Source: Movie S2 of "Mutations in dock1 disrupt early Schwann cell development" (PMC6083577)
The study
The authors examine zebrafish carrying mutations in dock1, which encodes an atypical activator of the Rho-GTPase Rac1, and ask whether the gene matters at different stages of Schwann cell development along the posterior lateral line nerve. Schwann cell precursors travel along this nerve before they mature.

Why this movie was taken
It is the wild-type reference for live imaging of actin in these precursors. A living, anaesthetised Tg(foxd3:gfp) wild-type larva, about 30-33 h after fertilization, was injected at the one-cell stage with sox10:Lifeact-RFP. Lifeact-RFP labels F-actin, mosaically, only in some sox10-expressing cells; not every labelled cell in view is identified. This is a single grayscale panel showing the Lifeact channel alone (white = Lifeact); the GFP channel is in the companion Movie S1. Confocal, 20x objective, one frame every 3 min for 3 h (60 frames). No clock or scale bar is printed, and body orientation is not marked.

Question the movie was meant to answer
Where is F-actin within the labelled cells, and how do its distribution and the cells' shape and position behave over time?

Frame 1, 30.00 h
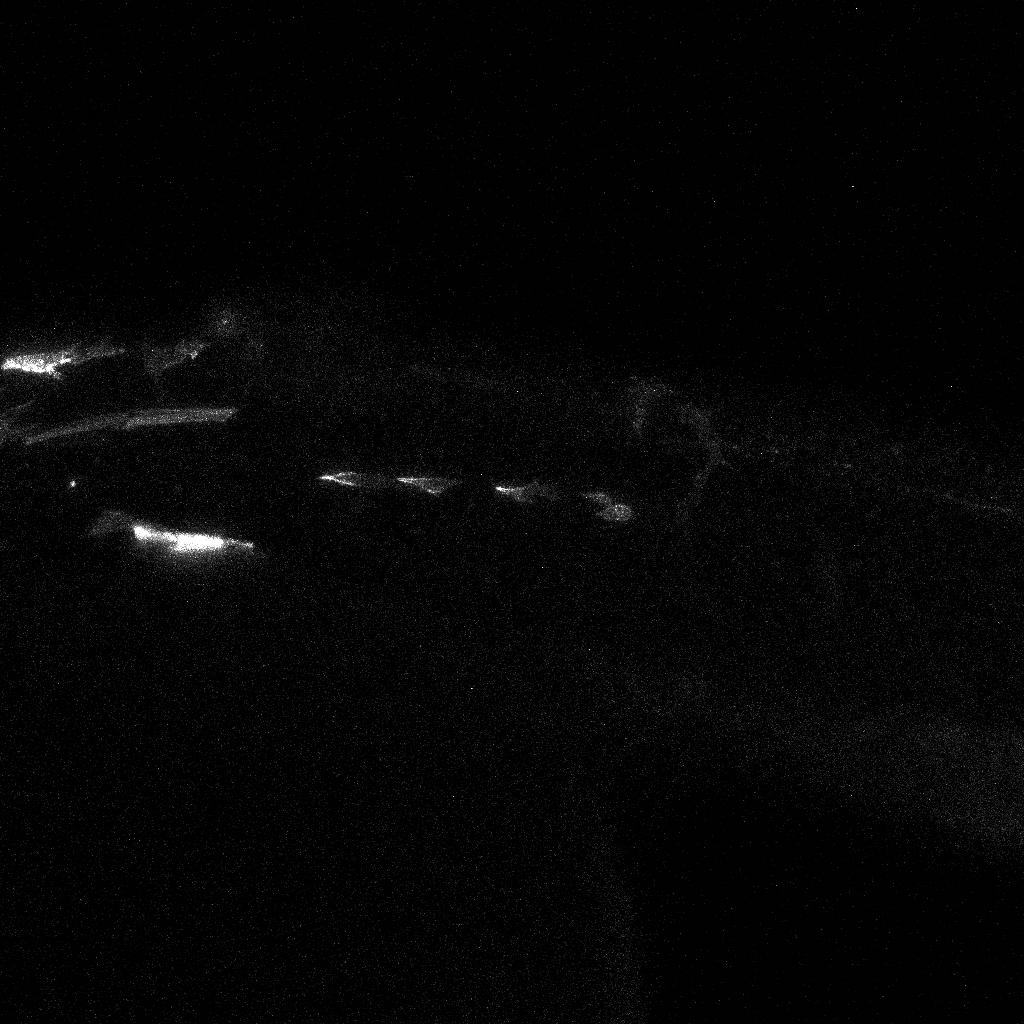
The Schwann cell precursors filmed here are neural crest derivatives that travel along the posterior lateral line nerve. As known from other work, they need its axons as a track and axonal Neuregulin acting through ErbB receptors to migrate (PMC3957165). To move, such a cell must polymerize actin at its leading side, grip the axons, and bring up its body. Rac1 promotes the branched actin behind protrusions, and Dock1 is a Rac1-specific activator (PMC11921805), so this wild-type larva shows normal actin behaviour before the mutants are judged.

At the start, four small actin-rich outlines form a single file. Faint signal already links the first to the second, so they may be parts of fewer, longer cells. The companion foxd3:GFP recording of this larva places them on one continuous foxd3-positive strand running toward the tail. In the clearest two, F-actin concentrates in a tapered tip and continues along both flanks around a dim middle, suggesting cortical actin around the cell body. Their tips point headward, hinting at shared polarity, but one frame cannot say whether the tip leads or trails.

A much brighter, elongated cell lies ventral to the strand; it and the long, straight strips, which resemble muscle fibres, have almost no foxd3:GFP, so they are probably not precursors. The irregular cells nearer the body edge may be other crest derivatives.

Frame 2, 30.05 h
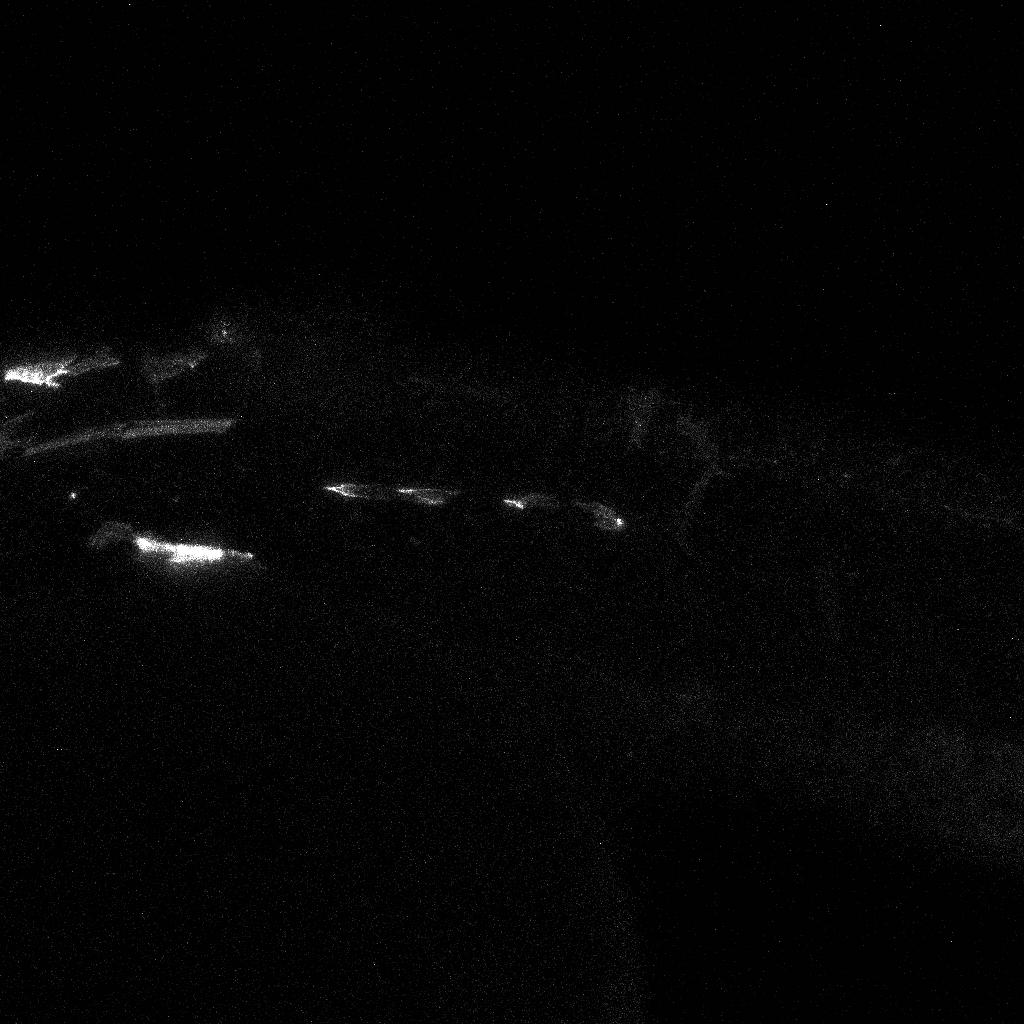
The precursors keep their single file while rearranging actin within it, most clearly in the last cell, at the end of the file that the other cells' tips point away from. Three minutes ago this cell ended in a dim, rounded outline. It now looks like a narrower arc with F-actin concentrated at its outer end, opposite to where the first three cells carry their bright tips. Such a focus could be new polymerization at a protruding front or actomyosin gathering as the rounded end contracts; a focus change could also contribute, so it must persist to count.

The whole larva has shifted together, so only movement relative to neighbouring tissue matters. By that measure, the bright tips of the first and third cells have moved slightly in the direction of their own bodies, while the second has barely moved. That weakly favours these tips being trailing ends, or protrusions retracting, over advancing fronts. The very bright cell and the fibre-like strips hold their shape.

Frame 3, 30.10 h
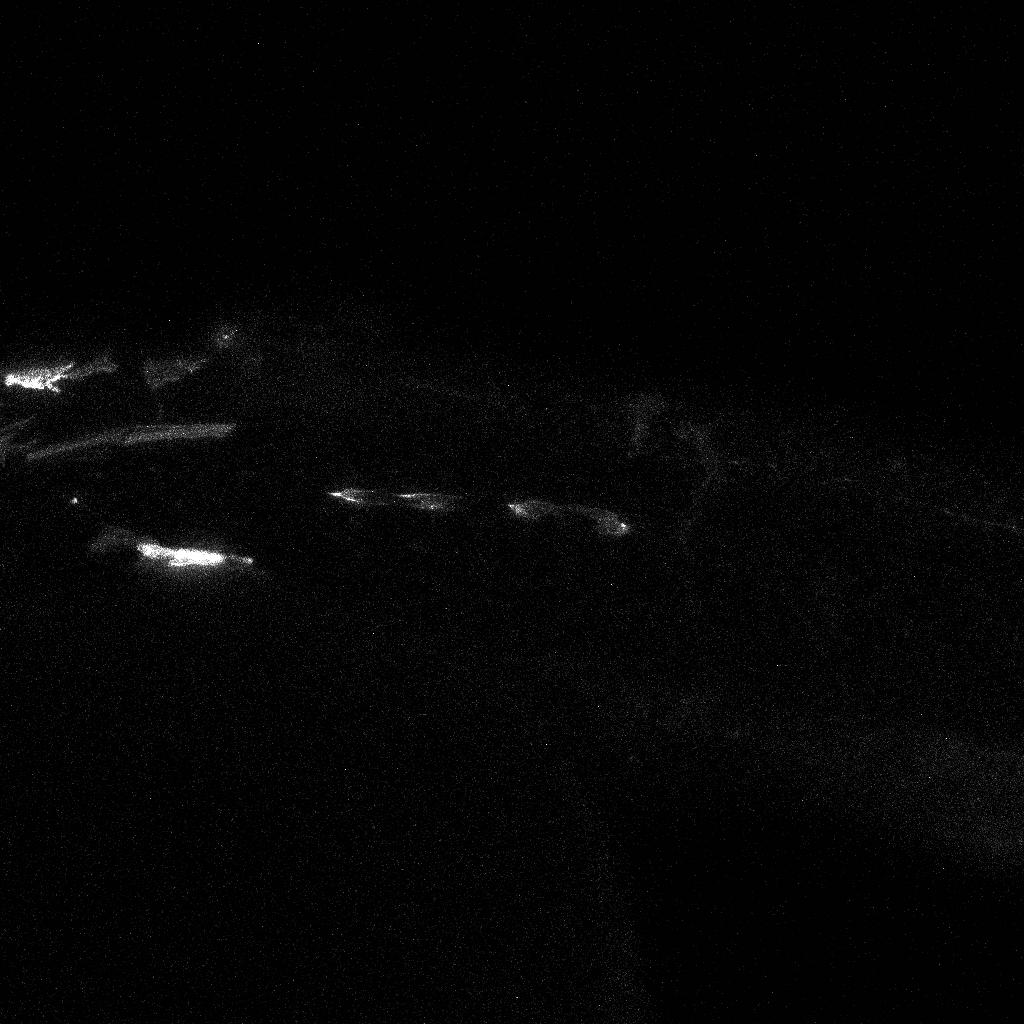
The precursors appear to be creeping along their track toward the outer end of the last cell, the opposite direction from their tapered tips. Against the nearly stationary fibre-like strips, the tips of the first and third cells have again shifted slightly toward their own bodies, while the second has held its place. The last cell's outer end has moved outward by a similar small amount. A second step the same way strengthens the idea that the tapered, actin-rich tips are trailing ends, where actomyosin probably contracts to draw in the rear, although steps this small still need to persist.

The last cell's outer focus of F-actin has softened into a broader, curved rim but stays at that end, which fits a remodelling front better than a fixed clump. Faint signal now bridges the third and last cells, so they may be touching, or may be two ends of one long cell; my count of four is therefore provisional. The very bright cell remains in place.

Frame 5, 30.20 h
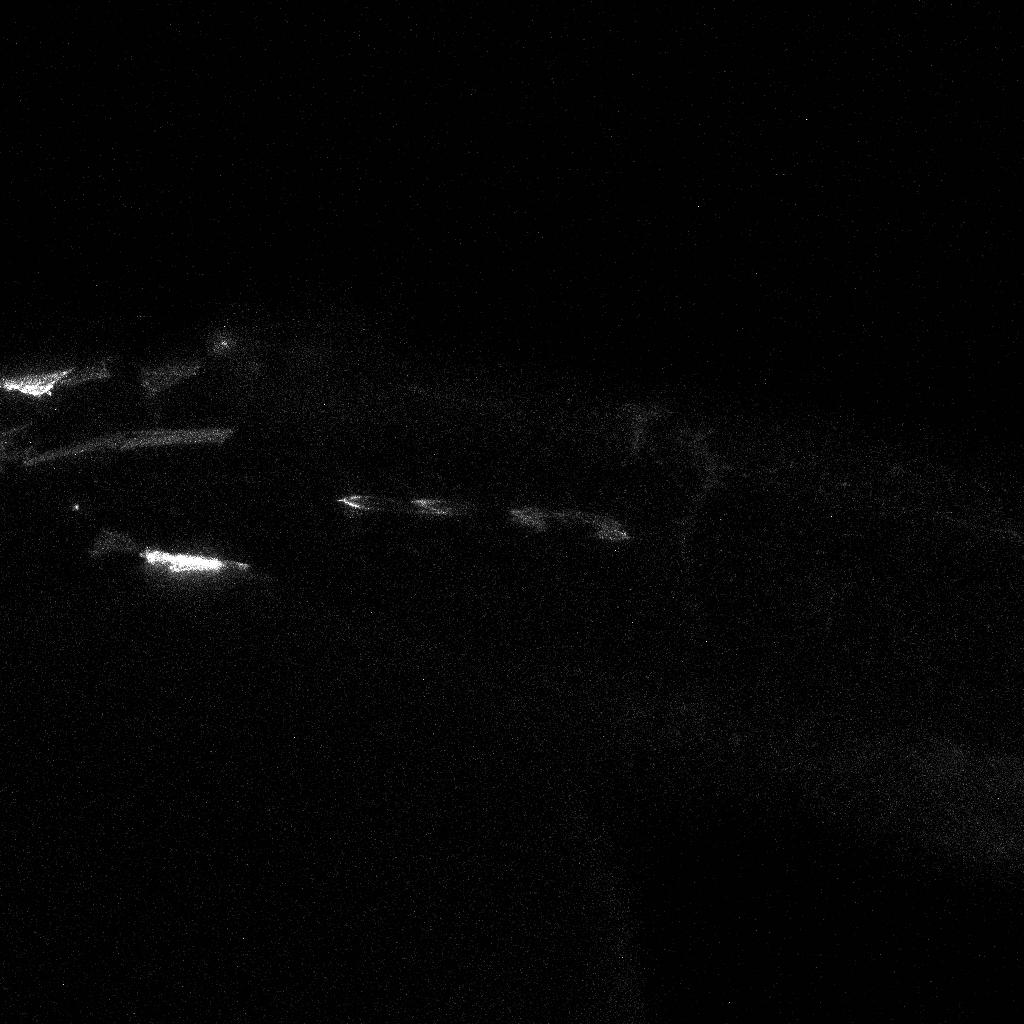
The precursors are now drawing in their trailing ends more clearly. Relative to the fibre-like strips, the tapered tips of the first two cells have moved steadily toward the last cell over six minutes, and the second, which had lagged, now moves at least as far as the first. Persistence over several frames makes these tips more likely rears than fronts. The first cell's spike has shortened while F-actin still lines both diverging flanks, as would be expected if cortical actomyosin were pulling in the rear.

The third and last cells have advanced much less, so the second rear is closing on the third and the file is not moving as a rigid unit. The third cell also loses its bright tip: F-actin there falls to about half and spreads along a blunter outline, so a bright focus at this end is not permanent. The last cell's outer end briefly sharpened into a bright point, then dimmed to a tapered edge with little net advance, probably a short-lived protrusion, though focus could contribute.

Near the body edge, an unidentified cell has largely filled the notch between its two prongs, suggesting independent actin remodelling there.

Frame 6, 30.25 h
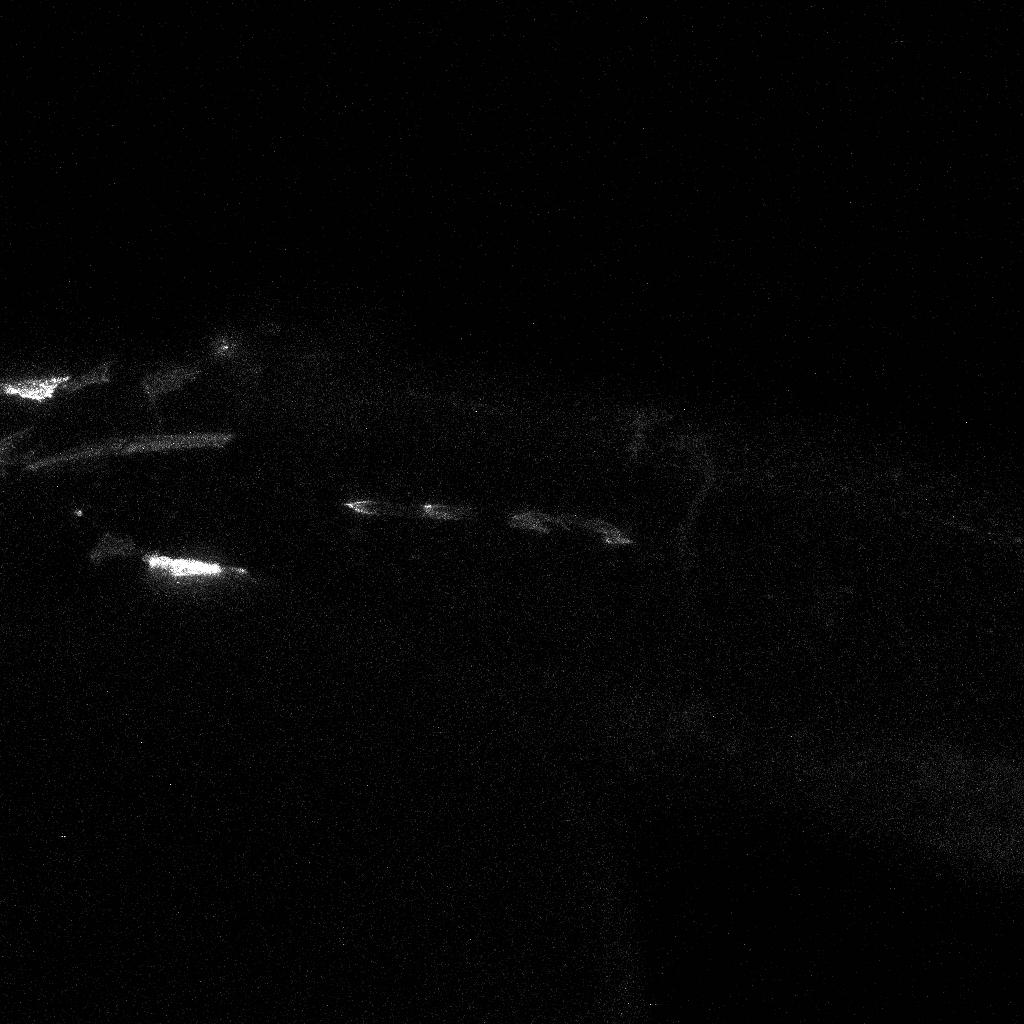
The first two precursor outlines are drawn forward together. Relative to the fibre-like strip, both rears move a similar small distance toward the last cell, and the spacing between them stays nearly constant, as it has since the start. That shared step suggests that they are linked, perhaps as two parts of one elongated cell. F-actin at the second outline gathers from two thin flanks into a compact bright spot as this happens. Actomyosin may have condensed there as the cell was pulled forward; actin polymerizing in place is possible too, and focus may add to the brightness.

The first outline keeps its pointed tip and actin-lined flanks. The third cell's rear has barely moved, and the second is closing on it. The last cell's outer end has hardly moved, still as a tapered arc, which fits a leading edge that is pausing or advancing only in small steps.

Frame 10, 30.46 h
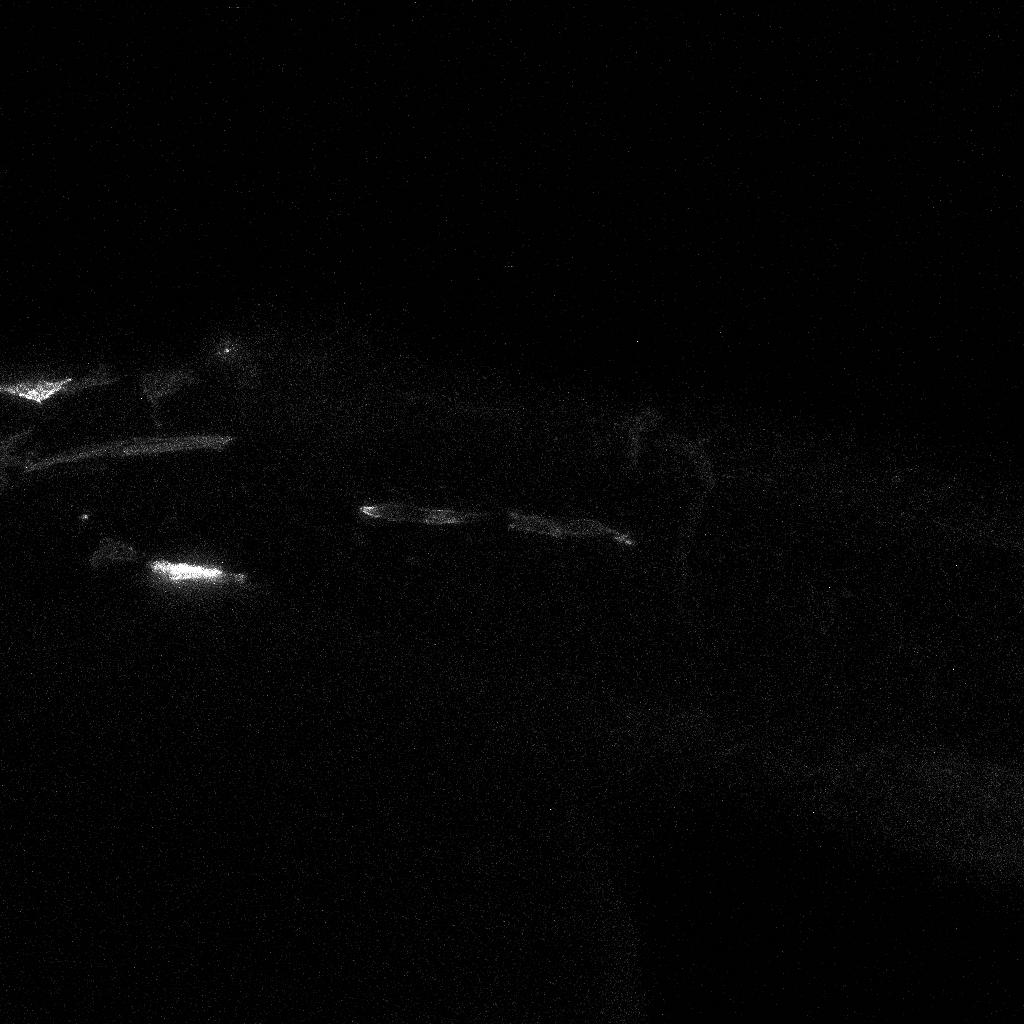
The first precursor keeps drawing in its rear at a steady pace, while the file's outer end makes almost no net progress, so the labelled chain shortens. Relative to the fibre-like strip, the first rear moves toward the last cell throughout these 12 minutes, and its pointed tip becomes blunter but stays rich in F-actin. Sustained actomyosin contraction at a releasing rear fits this better than protrusion. At the opposite end of the file, F-actin sharpens into a spot about midway and then dims again without gaining ground, probably a protrusion that did not hold.

The second cell's compact F-actin spot is carried forward for about six more minutes, then stops and disperses, leaving two thin flanks around a dim, elongated middle. It was therefore a transient concentration that travelled with the shortening cell. The first and second outlines now look almost continuous, as do the third and last. These pairs may be cells in close contact, or two long cells whose bulges I counted separately; membrane signal would be needed to decide.

Near the body edge, the brightest unidentified cell has reshaped into a triangle, remodelling without travelling.

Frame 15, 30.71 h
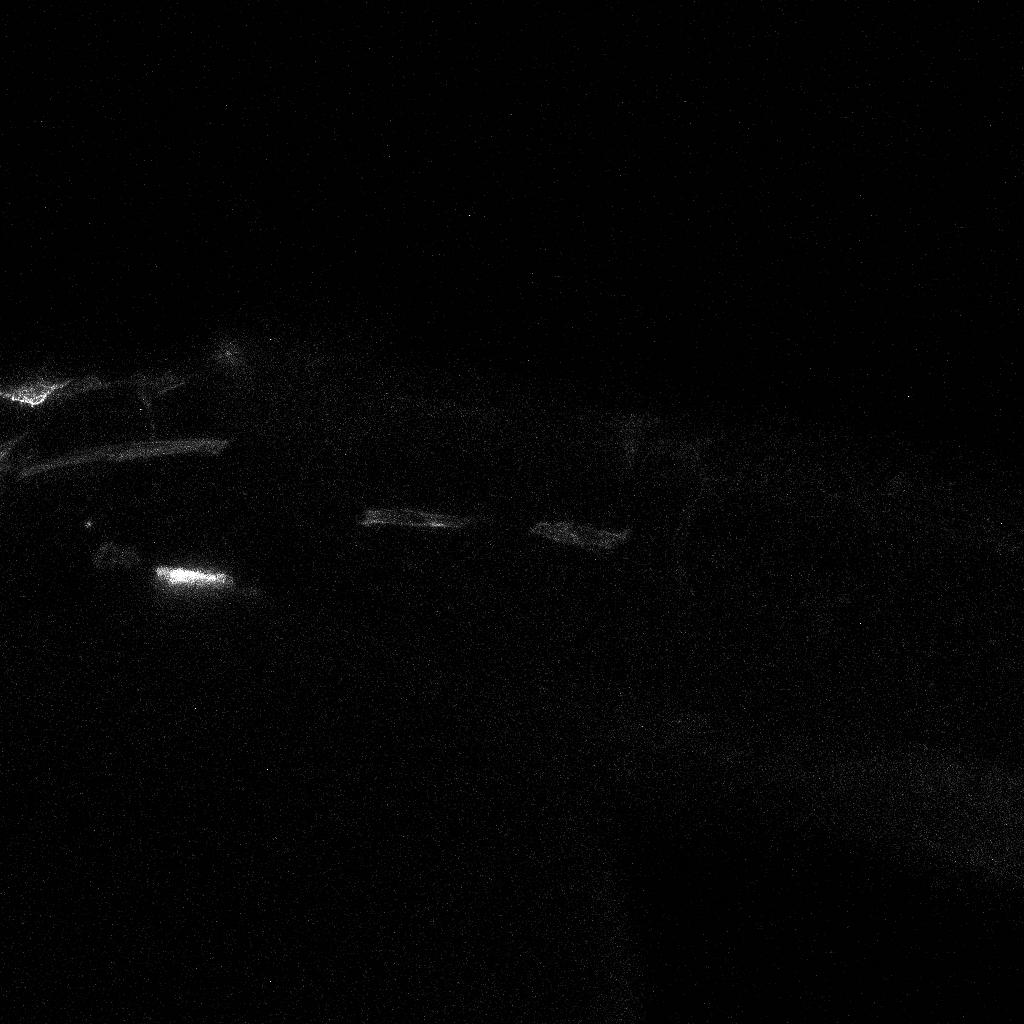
The precursor at the outer end of the file is drawing itself together on its track. Its rear, which I had called the third cell's rear, advances toward the outer end, faster in the last six minutes. The outer end pulls in slightly and then holds, so the cell shortens by about a fifth. F-actin sharpens into a spot at that end, then spreads along a blunter, more even outline. This probably reflects actomyosin retracting the rear while protrusion at the front pauses, though slight defocus may contribute to the dimming.

The two pairs stay continuous as the gap between them widens, so my four cells are more likely two elongated ones, which membrane label would have to confirm.

The first precursor loses its bright pointed rear and becomes blunt, with F-actin along both flanks. Its rear almost stops as the bright point fades to about half, so its withdrawal has paused. The earlier withdrawal was still real migration: trunk tissue beside the nerve, visible in the companion foxd3:GFP recording, drifts slightly the other way.

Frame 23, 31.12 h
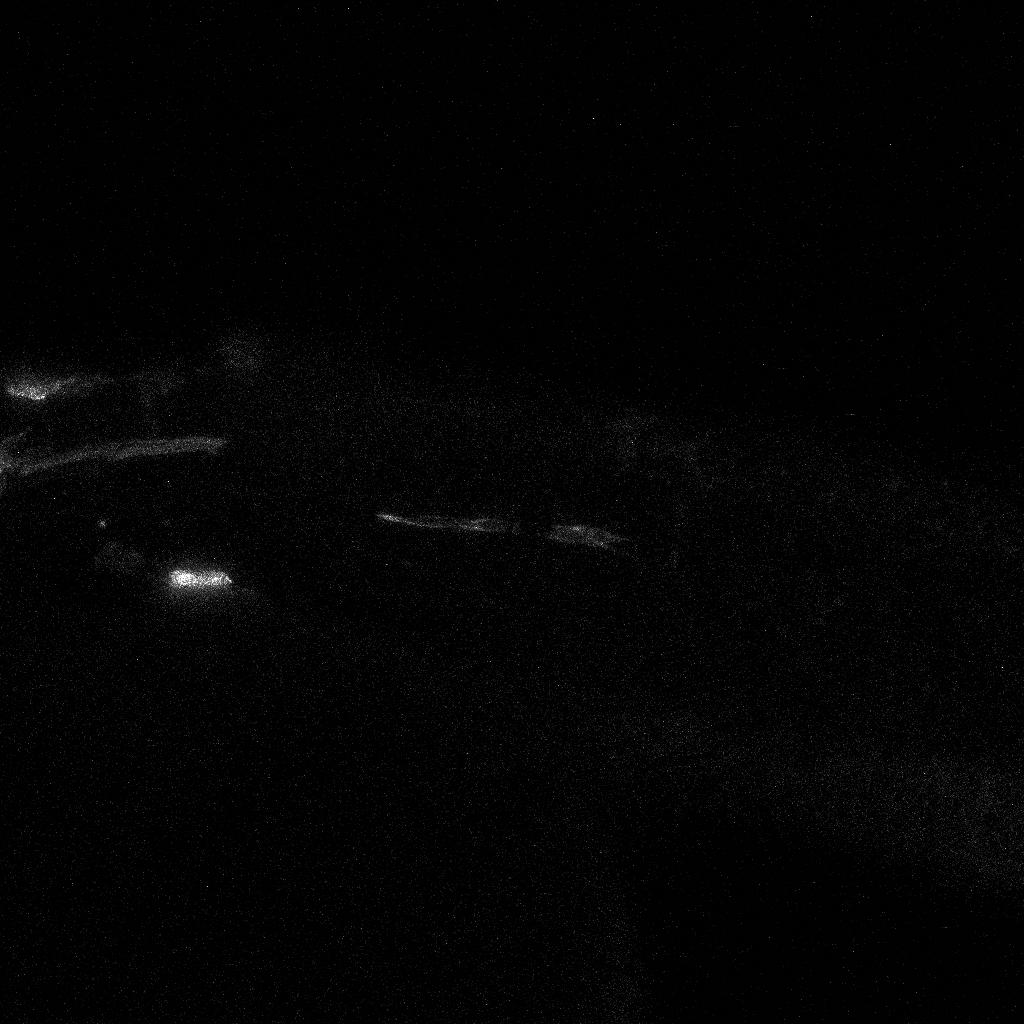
The rear precursor is now extending forward along the track: its leading end advances steadily toward the precursor ahead, lengthening the cell by roughly a quarter and narrowing the gap by over a third. Its rear moves little more than the nearby speck, so the lengthening comes from the front and cannot be tissue drift alone. Actin-driven protrusion probably pushes the front while the rear still grips. F-actin behind condenses from two flanks into one thin strand with a bright tip, as if the cell body had moved forward and left a tail, although the focal plane also shifts late in the interval.

The precursor ahead draws in its rear early, becoming compact with spots of F-actin, then tapers again without its front gaining ground. The two cells are therefore in different phases of extension and contraction, and the widening gap I noted earlier was temporary.

The very bright cell also shortens, but its identity remains unknown.

